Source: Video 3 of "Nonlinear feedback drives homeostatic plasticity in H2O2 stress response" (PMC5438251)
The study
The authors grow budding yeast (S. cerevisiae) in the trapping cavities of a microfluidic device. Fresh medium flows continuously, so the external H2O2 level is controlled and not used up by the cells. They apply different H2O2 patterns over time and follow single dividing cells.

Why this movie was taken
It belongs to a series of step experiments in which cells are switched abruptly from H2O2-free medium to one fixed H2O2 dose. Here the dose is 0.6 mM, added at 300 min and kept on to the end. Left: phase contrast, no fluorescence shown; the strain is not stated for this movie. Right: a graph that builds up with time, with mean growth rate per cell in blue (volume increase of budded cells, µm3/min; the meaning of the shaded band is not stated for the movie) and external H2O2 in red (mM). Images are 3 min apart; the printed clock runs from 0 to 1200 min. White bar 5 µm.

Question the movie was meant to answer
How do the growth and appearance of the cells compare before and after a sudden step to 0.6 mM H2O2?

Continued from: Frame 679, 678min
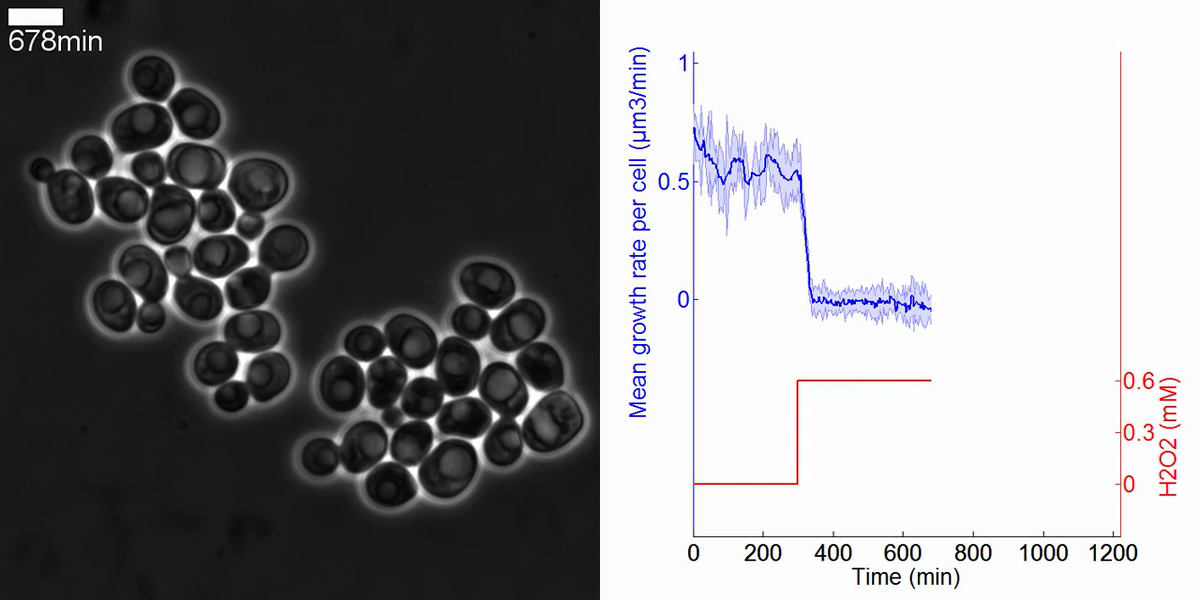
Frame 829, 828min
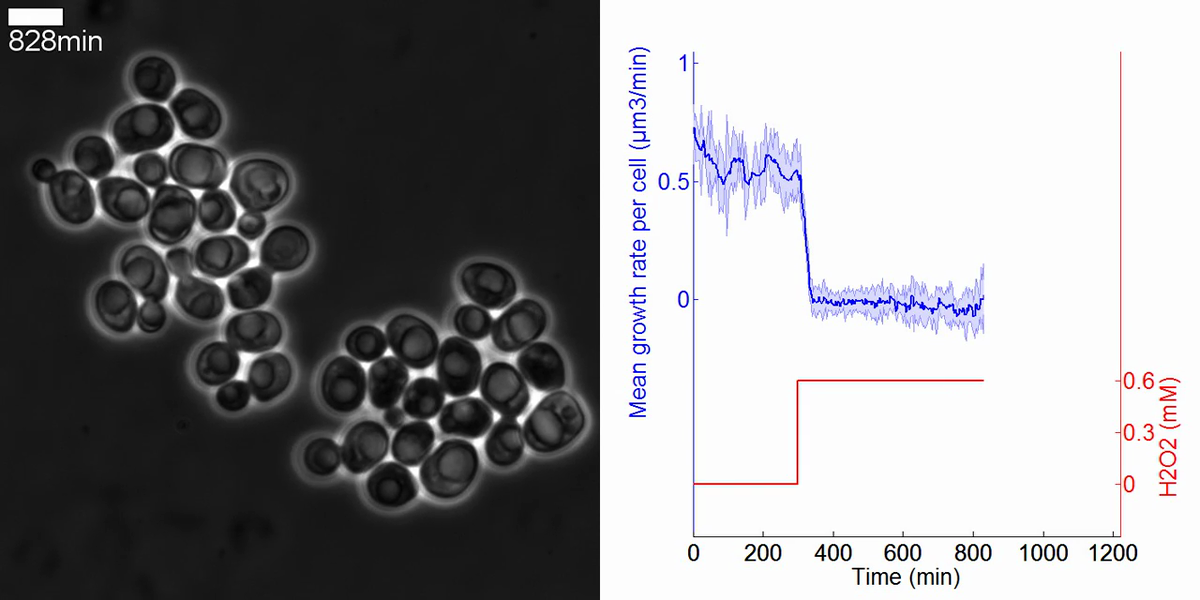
The cells remain arrested almost nine hours into peroxide, and most of them are slowly losing phase density rather than visibly preparing to recover. I see no new buds, the stalled buds stay small, and neighbours hold the same contacts. The paling seen at 678 min continues: the typical interior goes from about 1.2 to 1.6 times the brightness of the unchanged medium, and even the darkest cytoplasm lightens. It is strongest in several cells of the first cluster, including its largest cell. The cell tapering toward one of the two stalled buds that paled early fades with the others, not ahead of them, while a few cells in the second cluster stay dark.

Because phase contrast follows refractive index, this shared fading probably means thinner cytoplasm, through breakdown and dilution, leakage through damaged membranes, or vacuoles taking up more of the cell. Outlines stay sharp through most of the interval, so focus drift is a poor explanation. Vacuole-like bodies barely move, and no cell visibly bursts.

Mean growth reaches about -0.05 to -0.06 µm³/min near 780-800 min, mildly favouring slow shrinkage, but outlines have hardly changed since 378 min. The final jump back to about zero comes with a wider band and no bud enlargement, so it is not evidence of recovery.

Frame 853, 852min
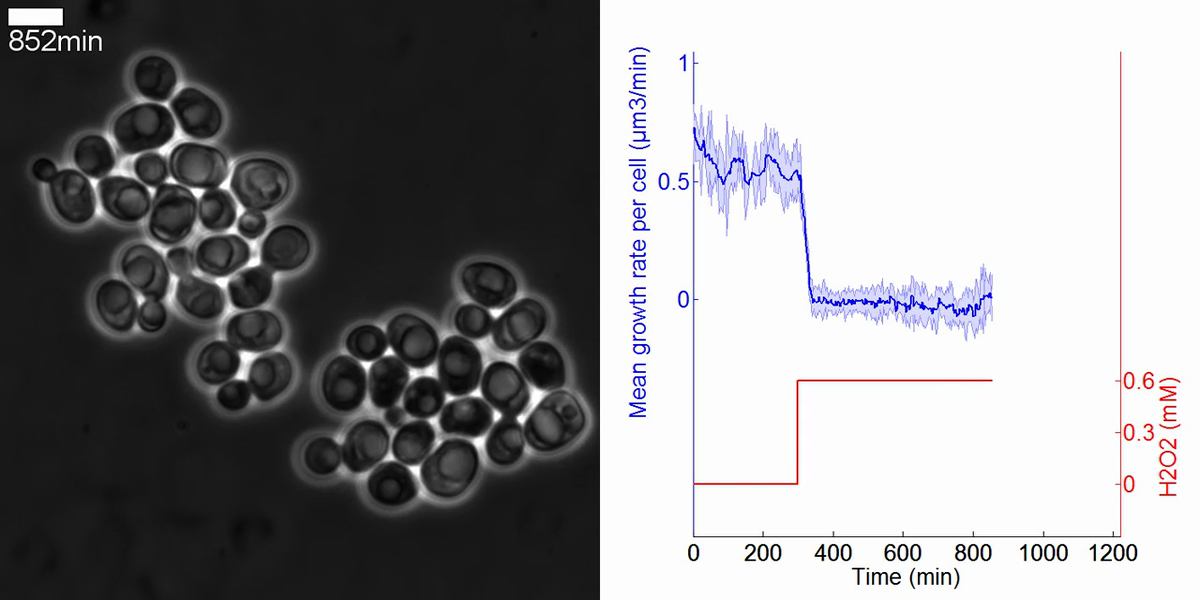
The cells remain arrested more than nine hours into peroxide, and nothing here suggests that their defences have caught up. I see no new buds, the stalled buds are no larger, and cells keep their contacts and nearly fixed vacuole-like bodies. A population resuming growth should first refill its stalled buds, since secretion is directed there.

Mean growth creeps just above zero, to about 0.02-0.03 µm³/min, but the band is wide and no cell enlarges to match. Cells of both clusters blur together around 834-840 min and then largely sharpen again, a focus shift that could move the measured outlines and contribute to this small rise.

The same shift makes further fading harder to judge from one moment to the next. The interiors nevertheless stay pale across most of both clusters once focus improves, with only slight further change over these 24 min, so the loss of phase density is real and shared. It is not specific to the tapering cell and its bud.

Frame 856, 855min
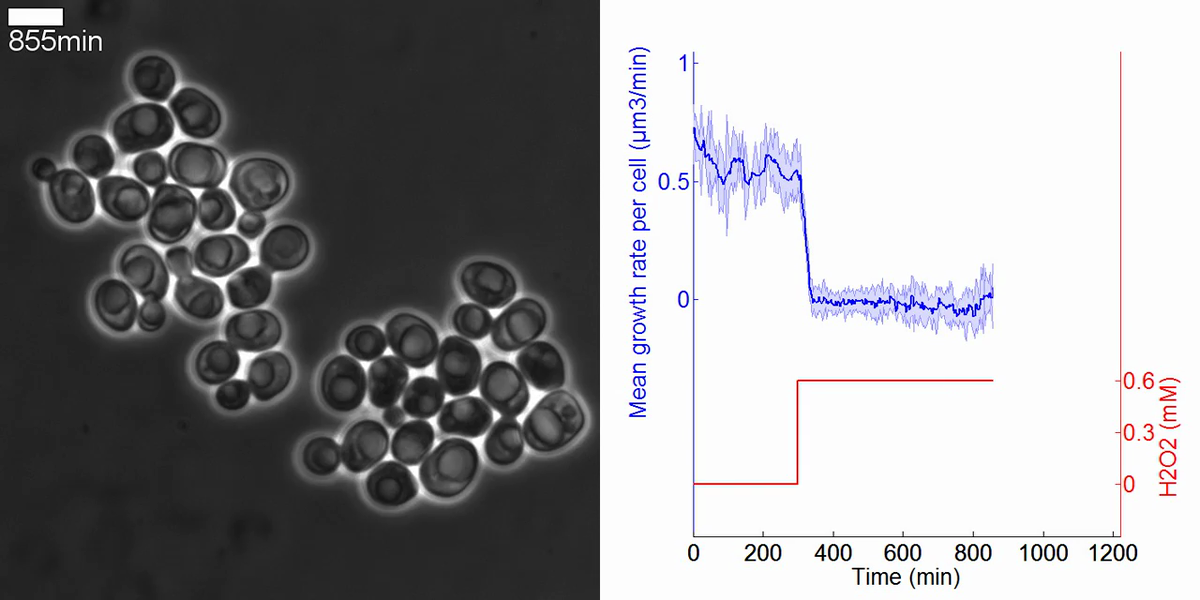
The cells remain arrested under 0.6 mM peroxide, with no visible change over these 3 minutes. I see no new bud, the stalled buds are no larger, and the vacuole-like bodies keep their places within each cell, in line with the low internal activity inferred earlier. Mean growth stays near zero with a wide band, so the slight rise noted at 852 min has not developed into recovery.

So short an interval is a weak test on its own: even an unstressed cell would add only about 1.5 µm³ in this time. The case for lasting arrest rests on the hours of stalled buds and fixed contacts. The cells look slightly paler, but the empty medium brightens with them, so this is an illumination or display change rather than a sudden loss of cytoplasm. The tapering cell and its presumed bud show no separate progress, and no cell lyses. Dormancy and death with an intact wall remain indistinguishable.

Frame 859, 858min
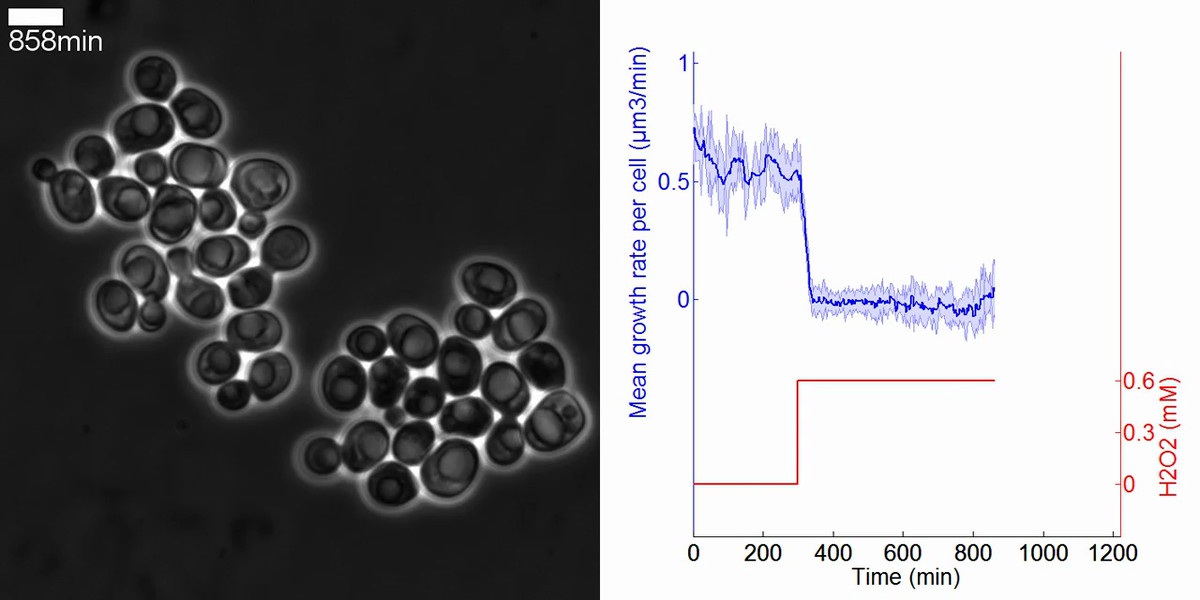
The cells remain arrested, with no visible biological change over these 3 minutes. I see no new bud, the stalled buds are no larger, neighbours keep the same contacts, and the vacuole-like bodies hold their size and place. The slight overall paling noted at 855 min has reversed in cells and empty medium together, confirming that it was not a loss of cytoplasm. The slow paling built up over the preceding hours remains in most cells, including the tapering cell and its presumed bud, without visible further progress.

Mean growth ticks up to about 0.05 µm³/min, with a wide band. Taken literally, that is roughly a tenth of the unstressed rate and would add only about 0.15 µm³ per cell in this interval, far too little to see. A few cells restarting could produce such a rise, but so could outline errors as brightness and focus vary. Sustained filling of the stalled buds would be needed to call it recovery.

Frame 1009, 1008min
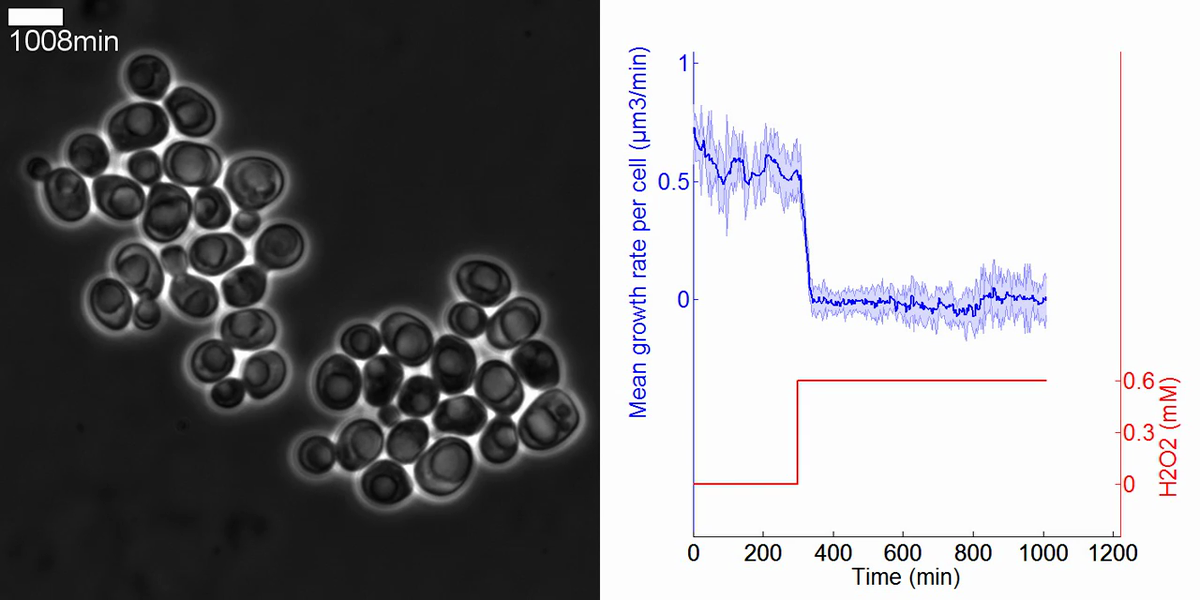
The cells remain arrested almost 12 hours into peroxide, and the small rise at 858 min did not lead to recovery. Mean growth falls back to about zero by 882 min and stays within a few hundredths of it. I see no new buds, and the stalled buds have not filled, although at the earlier rate this interval covers nearly two unstressed doublings. The slow paling of the interiors levels off near 900 min, so whatever was thinning the cytoplasm has largely run its course.

One small cell near the centre of the first cluster changes shape inside. Its round vacuole-like body becomes indented from about 933 min, shows a dark spot by 984 min that shifts between frames, and is a curled, uneven shape at 1008 min, while the cell's outline stays the same and its neighbours barely change. The vacuole membrane may be folding inward, as in microautophagy in a living cell, or collapsing during delayed death. A shifting spot would fit a particle loose in fluid vacuole contents. Without a viability marker I cannot choose, and no cell visibly lyses.

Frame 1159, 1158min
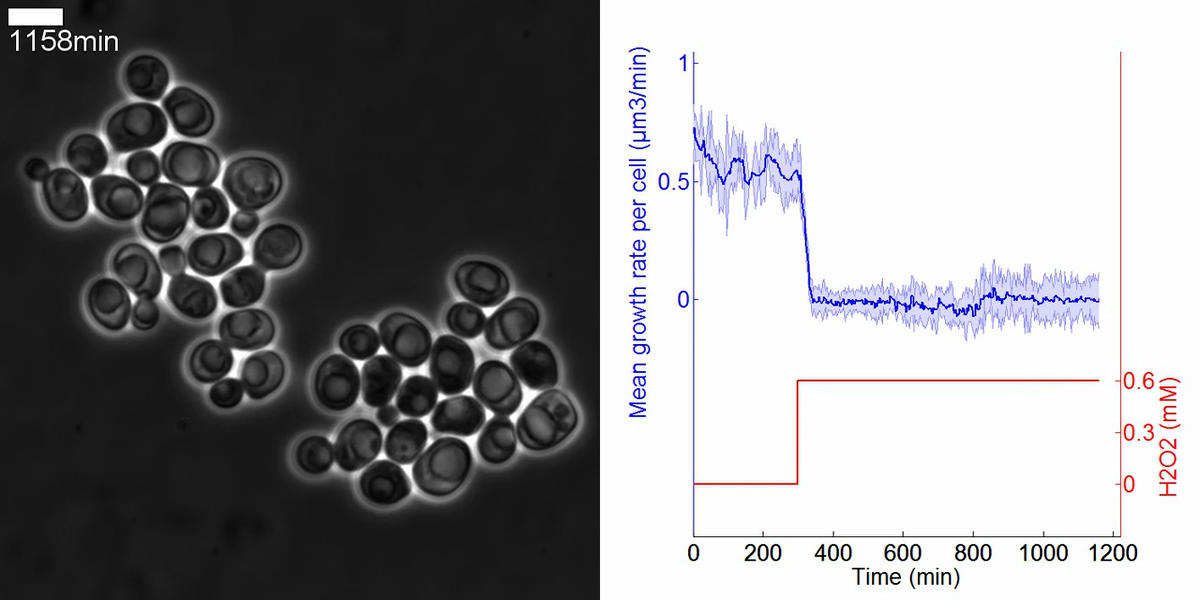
The cells remain arrested more than 14 hours into peroxide, long after antioxidant induction should have restored growth if it could. Mean growth stays within a few hundredths of zero. I see no new buds, no refilling of the stalled ones and no shift in neighbour contacts, over an interval that would allow nearly two unstressed doublings.

Vacuole changes now spread to more cells. In the lower part of the second cluster, one cell with a large vacuole-like body gains a small dark spot at that body's edge around 1083 min; a spot then appears at different places over the body and at least two are present by 1158 min. Its neighbour toward the outer bud, a small cell on the far side of the cluster and one of the lowest cells of the first cluster each develop a dark indentation at the body's rim, clear from roughly 1080-1120 min. The small cell near the centre of the first cluster keeps its curled, dark-spotted interior. Cytoplasm may be pushing into vacuoles by microautophagy, or vacuoles may be collapsing as dead or dying cells slowly decay; the scattered timing fits either.

The interiors do not pale further, and the tapering cell darkens slightly. With outlines unchanged and no lysis visible, the movie shows failure to resume growth at 0.6 mM, but does not prove death.

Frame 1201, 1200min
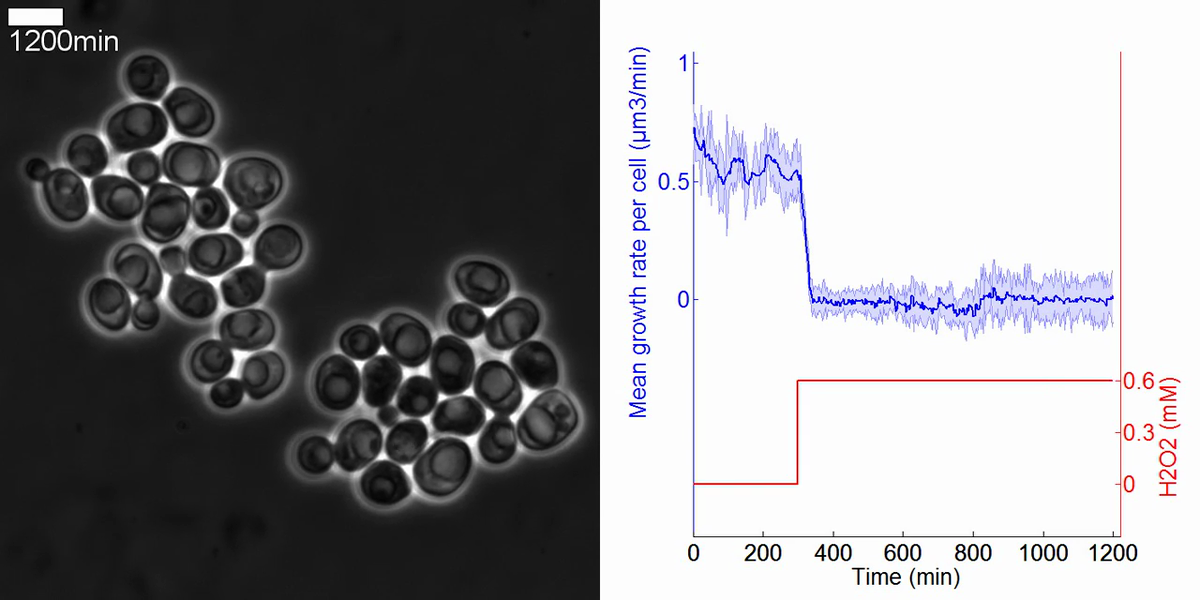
The cells end the movie still arrested, 15 hours after the step, with no sign that their defences have brought internal peroxide low enough for growth. An unstressed budded cell would have added about 20 µm³ in these 42 min, enough to fill a small bud visibly. Instead, mean growth stays at zero, the stalled buds are no larger, and I see no new buds, altered contacts or lysis. The curled, dark-spotted interior near the centre of the first cluster and the indented vacuole-like bodies elsewhere also persist.

In a mottled cell low in the second cluster, a small dark spot shifts or fades between frames without a consistent direction. It may be a particle jostling in a fluid vacuole, which would not require a living cell, though small focus changes could contribute.

Across the movie, asynchronous growth near 0.5-0.6 µm³/min gives way within about 40 min to lasting arrest. Vacuole-like bodies round up and become still by about 130 min after the step, and most interiors then pale slowly until about 900 min. The 0.6 mM step therefore exceeds what these cells can adapt to over 15 hours; only peroxide removal or a viability marker could separate dormancy from death.

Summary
Budding yeast grow by directing secretion into one bud per cycle, so growth and division depend on metabolism, translation and the actin cytoskeleton. From 0 to 300 min without peroxide, four large cells and their first buds become about 42 bodies, buds included, and 45 once the last buds have emerged at 306 min. Mean growth swings between roughly 0.5 and 0.7 µm³/min, probably as buds start and fill at different times. H2O2 steps to 0.6 mM at about 300 min. Existing buds fill briefly, then growth falls to zero by 335-340 min and never recovers. Vacuole-like bodies still reshape at 312-330 min, round up by 342-366 min and are nearly still by about 430 min in most cells. Interiors of most cells then pale slowly until about 900 min, while buds stay stalled and contacts fixed through 1200 min. In other work, Yap1 induces antioxidant genes within tens of minutes. Here such defences, if made, did not restore growth. The fast stop probably reflects direct oxidation of metabolic, translational or secretory machinery, but the movie shows no molecules. No cell visibly lyses. In the study's companion movie at this dose, cells show no clear propidium iodide signal at 20 h, yet most are positive by about 62 h. If the dye was present throughout, membranes stay closed over the period shown here, and the arrest leads to death much later.

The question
The movie answers clearly for this dose. Before the step, cells are phase-dense with small, changing vacuole-like bodies, bud repeatedly and grow at about 0.5-0.6 µm³/min (150-291 min, including 258 min). After it, growth drops between 306 and 340 min and stays within a few hundredths of zero, with no clear new buds after about 306 min. Appearance changes to large, round, nearly immobile vacuole-like bodies and progressively paler interiors within intact outlines (378, 528, 855 and 1200 min). The small rise near 852-858 min coincides with focus and brightness shifts and brings no bud filling. Companion step movies bracket the result: at 0.4 mM growth only dips, to about 0.15 µm³/min near 360 min, and returns to about 0.6 by 520 min; at 0.5 mM some cells resume division while others stay arrested. The cause and reversibility of the arrest are not answered, and this movie has no viability marker or unstepped control.

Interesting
1. Buds from tiny to nearly full-sized stop together. This suggests a block on growth itself rather than one cell-cycle checkpoint; moderate confidence. Test with markers for budding and nuclear division, plus translation and secretion reporters.

2. Vacuole-like bodies outlast growth as active structures: they reshape within minutes while growth is falling, round up by about 366 min, then nearly freeze. Vacuoles may fuse or swell, after which energy loss or death stops their remodelling. I am confident of the sequence, less of its cause. Test with a vacuole-membrane marker, ATP and pH sensors, and fusion mutants.

3. Most cells slowly pale from about 400 to 900 min, from darker than the medium to clearly brighter, with outlines almost unchanged. The companion movie shows similar paling in cells without clear propidium iodide signal, so breakdown or dilution of cytoplasm and vacuole expansion are likelier than leakage through an open membrane; moderate confidence. Test with quantitative phase imaging of dry mass.

4. Single cells diverge late: one vacuole-like body curls and gains a moving dark spot (933-1008 min), and several others become indented from about 1080 min. These could be microautophagy or vacuole collapse; low confidence. Test with autophagy mutants, a vacuole-membrane marker, focal stacks and peroxide washout to see which cells regrow.

